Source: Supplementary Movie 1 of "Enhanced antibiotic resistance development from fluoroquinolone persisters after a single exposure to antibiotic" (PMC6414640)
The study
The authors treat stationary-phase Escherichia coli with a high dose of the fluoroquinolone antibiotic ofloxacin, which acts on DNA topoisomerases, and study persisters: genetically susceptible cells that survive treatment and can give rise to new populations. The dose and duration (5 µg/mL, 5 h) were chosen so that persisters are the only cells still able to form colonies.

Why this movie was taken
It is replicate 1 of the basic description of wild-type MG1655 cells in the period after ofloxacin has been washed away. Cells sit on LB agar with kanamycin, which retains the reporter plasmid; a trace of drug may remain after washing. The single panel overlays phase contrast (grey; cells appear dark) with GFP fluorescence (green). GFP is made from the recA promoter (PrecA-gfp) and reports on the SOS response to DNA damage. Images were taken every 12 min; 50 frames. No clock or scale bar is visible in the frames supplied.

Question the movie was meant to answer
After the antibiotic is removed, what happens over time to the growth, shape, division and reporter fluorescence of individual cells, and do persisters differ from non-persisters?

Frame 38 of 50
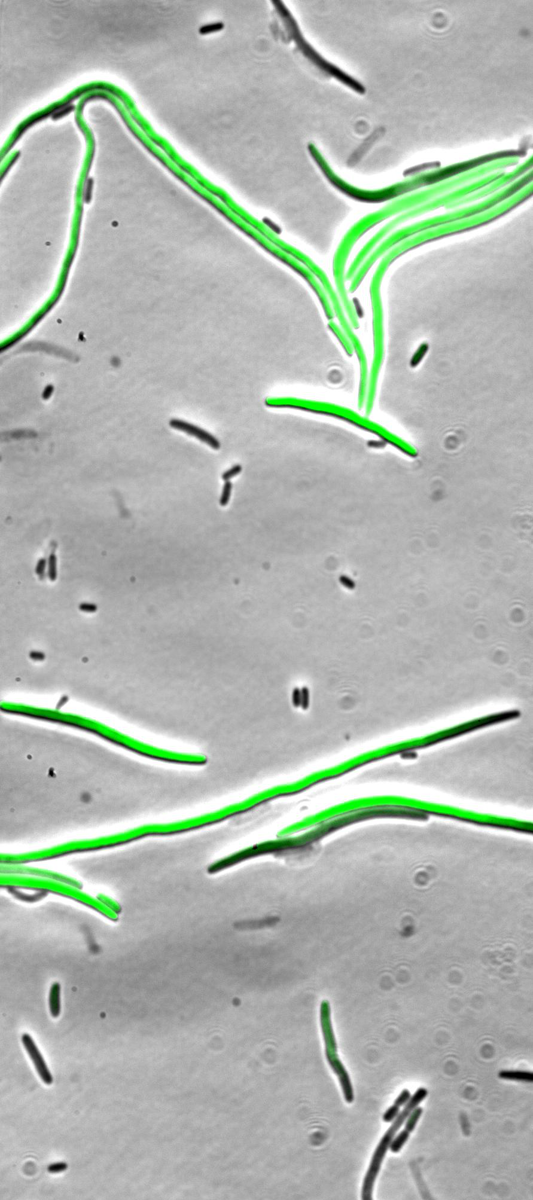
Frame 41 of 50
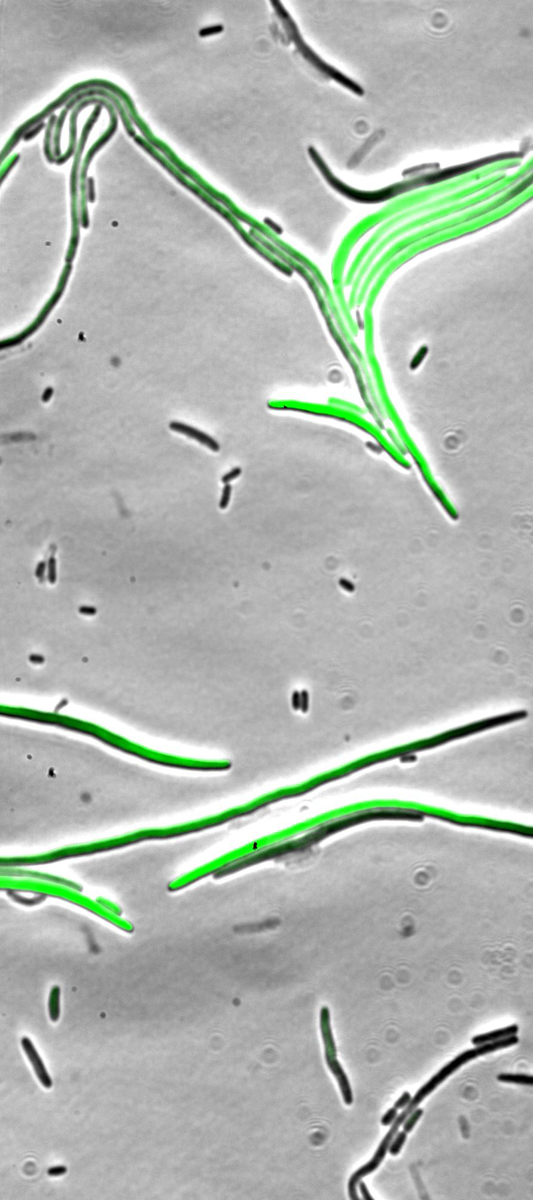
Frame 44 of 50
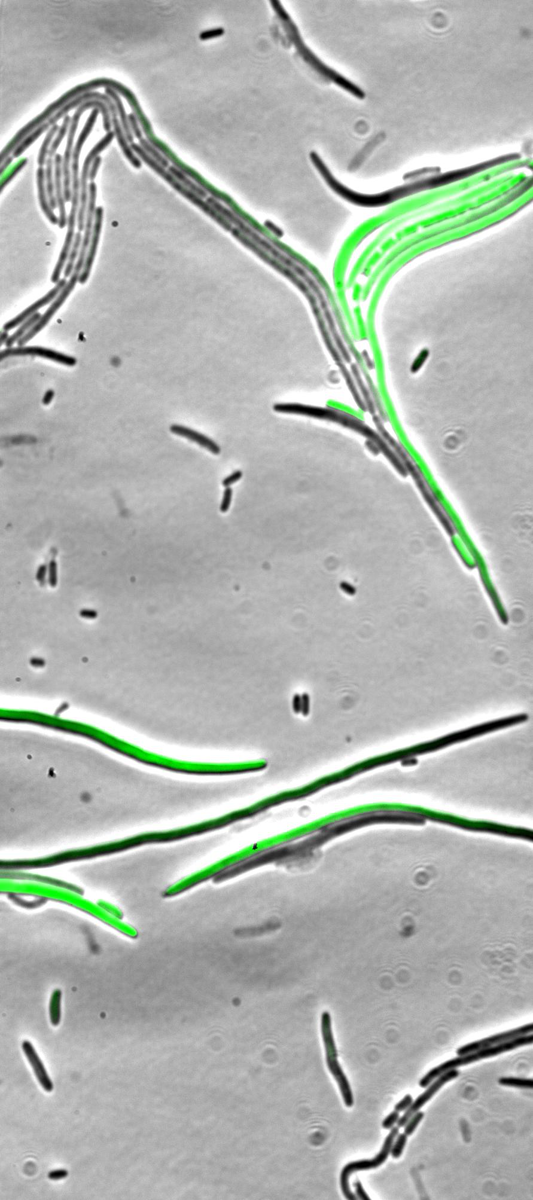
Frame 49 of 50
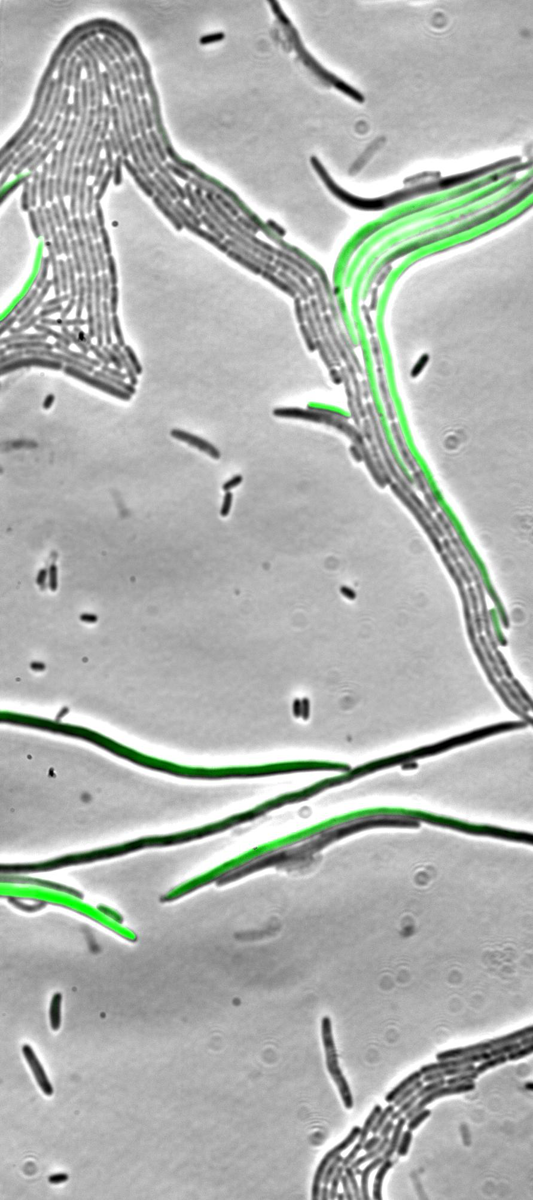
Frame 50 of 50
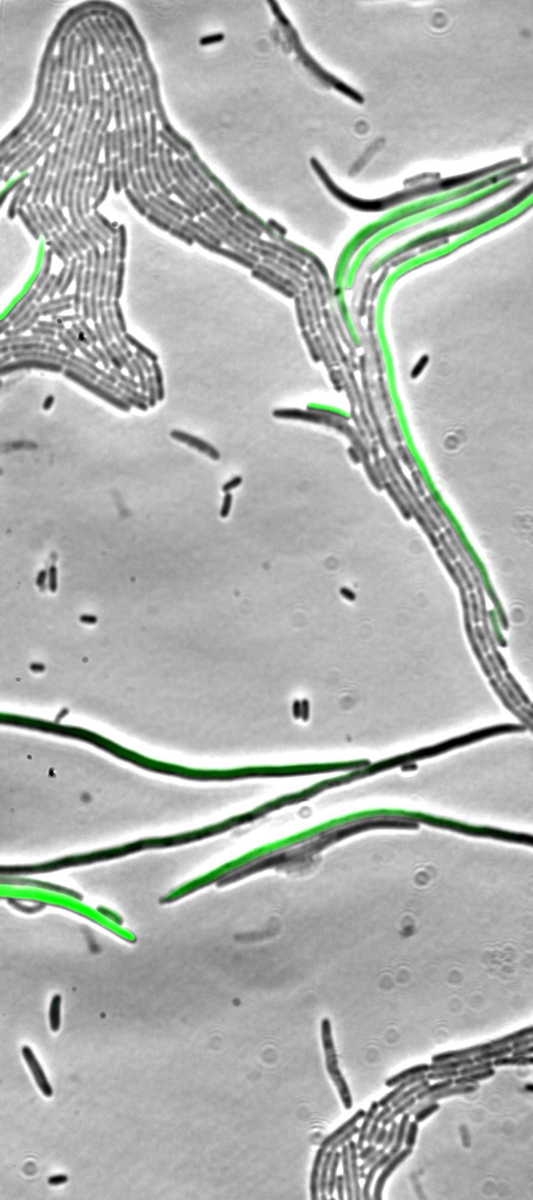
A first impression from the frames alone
First daughters released from filament ends stop growing and stay SOS-bright while their siblings proliferate. The first short cell separates at frame 37 while bright. It keeps roughly constant length and strong PrecA-gfp to the end, while the rest of the lineage septates and goes nearly dark. A second short bright cell at a strand head behaves the same way. Polar divisions may discard compartments with damaged, incomplete or no chromosomes, leaving a repaired central stretch to found the colony. Stable GFP would then persist only because these cells do not dilute it. An alternative is that ongoing SOS in the end daughter keeps it arrested. The arrest is seen; the cause is inferred.

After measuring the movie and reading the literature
Some filament ends shed cells that stall
In two of the three antibiotic-surviving E. coli filaments followed here, the first short cells cut from one end stopped growing while the rest founded a colony, but only one of those four end cells stayed bright for the DNA-damage reporter.

The tests that would settle this were not possible or not run: there is no DNA label, and interior daughters were not counted against end daughters. One of the three persister ends I could follow also goes against the claim: in Movie 2's main colony the terminal daughters keep dividing. What follows is therefore a description of few cells.

In the upper left of Movie 1 a persister grows into a long green filament. The first cut falls at its advancing tip in frame 37. The released cell swings aside and parks against another filament; its length changes by about 3% over 132 minutes and it stays near full green, with a late decline, while its relatives multiply and darken. This example is sound.

The second needs correcting. It is the next piece of the same end, cut at frame 40. It lengthened from about 27 to 36 pixels and gained GFP until frame 44, then stalled and lost about two-thirds of its signal. It does not stay bright.

At the lower right another persister sheds two end daughters. Each divides once, and the products stay the same size, one pair for over two hours, while the filament threads between them and founds a colony. They are nearly dark, and the third end piece keeps growing. So 4 of 5 end daughters in two persisters stalled, and only 1 of those 4 stayed bright. In Movie 2 a filament shed three short bright end cells, none of which grew, but it founded no colony itself.

The cause is untested. Treated filaments are reported to have diffuse mid-cell nucleoids, so end pieces may lack a usable chromosome; I put this at about 45%. Continuing damage signalling is the main rival, and chance is not excluded. The idea that GFP lasts only because it is undiluted is weak: other non-growing cells lose nearly all their GFP. The overlay clips at full green, so bright values are lower limits.

The source paper circles both cuts in Figure 1a and its last GFP panel shows the parked bright cell. Its text says only that many daughters continue to replicate, and its measurements stop at first division. I did not see the images of its Supplementary Figures. A later ciprofloxacin study describes normally growing progeny. Recalled papers on asymmetric division and DNA-less end cells could not be opened. I rate this a modest new case of a known kind.

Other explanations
1. Ongoing SOS or unrepaired DNA in the end cells (about 25%). For: cell 2's rise, cell 1's lasting brightness. Against: the lower-right stalled cells are nearly dark.
2. Chance differences among filament daughters with no end bias (about 15%). For: few ends, Movie 2's persister, no interior count. Against: successive daughters stalled at both Movie 1 ends.
3. Membrane damage or dying end cells (about 8%). For: cell 2's late GFP loss. Against: cells stay phase-dark with intact outlines.
4. Mechanical pinning (about 7%). For: cell 1 lies against a filament, cell 2 is pushed. Against: the right-hand lower-right pair and Movie 2 end cells stall with open agar beside them.
Wrong lineage: rejected for cell 1 by the visible septum, very unlikely for cell 2. Display bleed-through: rejected by phase outlines and frame 43.

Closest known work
Nearest opened: the source paper PMC6414640, same cells and divisions, daughter fate by position not stated. Next: PMC12074638, Umetani et al. 2025 (opened, keyword passages): ciprofloxacin persisters filament and then give normal-sized, normally growing progeny; stalled end daughters not mentioned in the passages read. Left as new: tracked stalling of 4 of 5 end daughters, separable from reporter brightness. PMC5345879 and PMC6959608: abstract openings only. Leads from memory, untested: Raghunathan et al. 2020 (short daughters of DNA-damage filaments grow normally, the opposite), Bos et al. 2015, Goormaghtigh and Van Melderen 2019, and old work on DNA-less cells cut from filament ends. Two guessed ids were not in the open collection.

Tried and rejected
Cell 2 from the bright neighbouring bundle: very unlikely after following the septum over frames 40-43. Cell 2 as an independent second end: rejected. Bleed-through from the crossing filament: rejected at frame 43. A dark, roughly constant end cell at the left edge (frames 45-50) was not counted because its origin is off-frame. Not run: interior-versus-end daughter count, analysis of the untreated movie, nucleoid content (no channel). Full fluorescence quantification was impossible because the overlay clips.

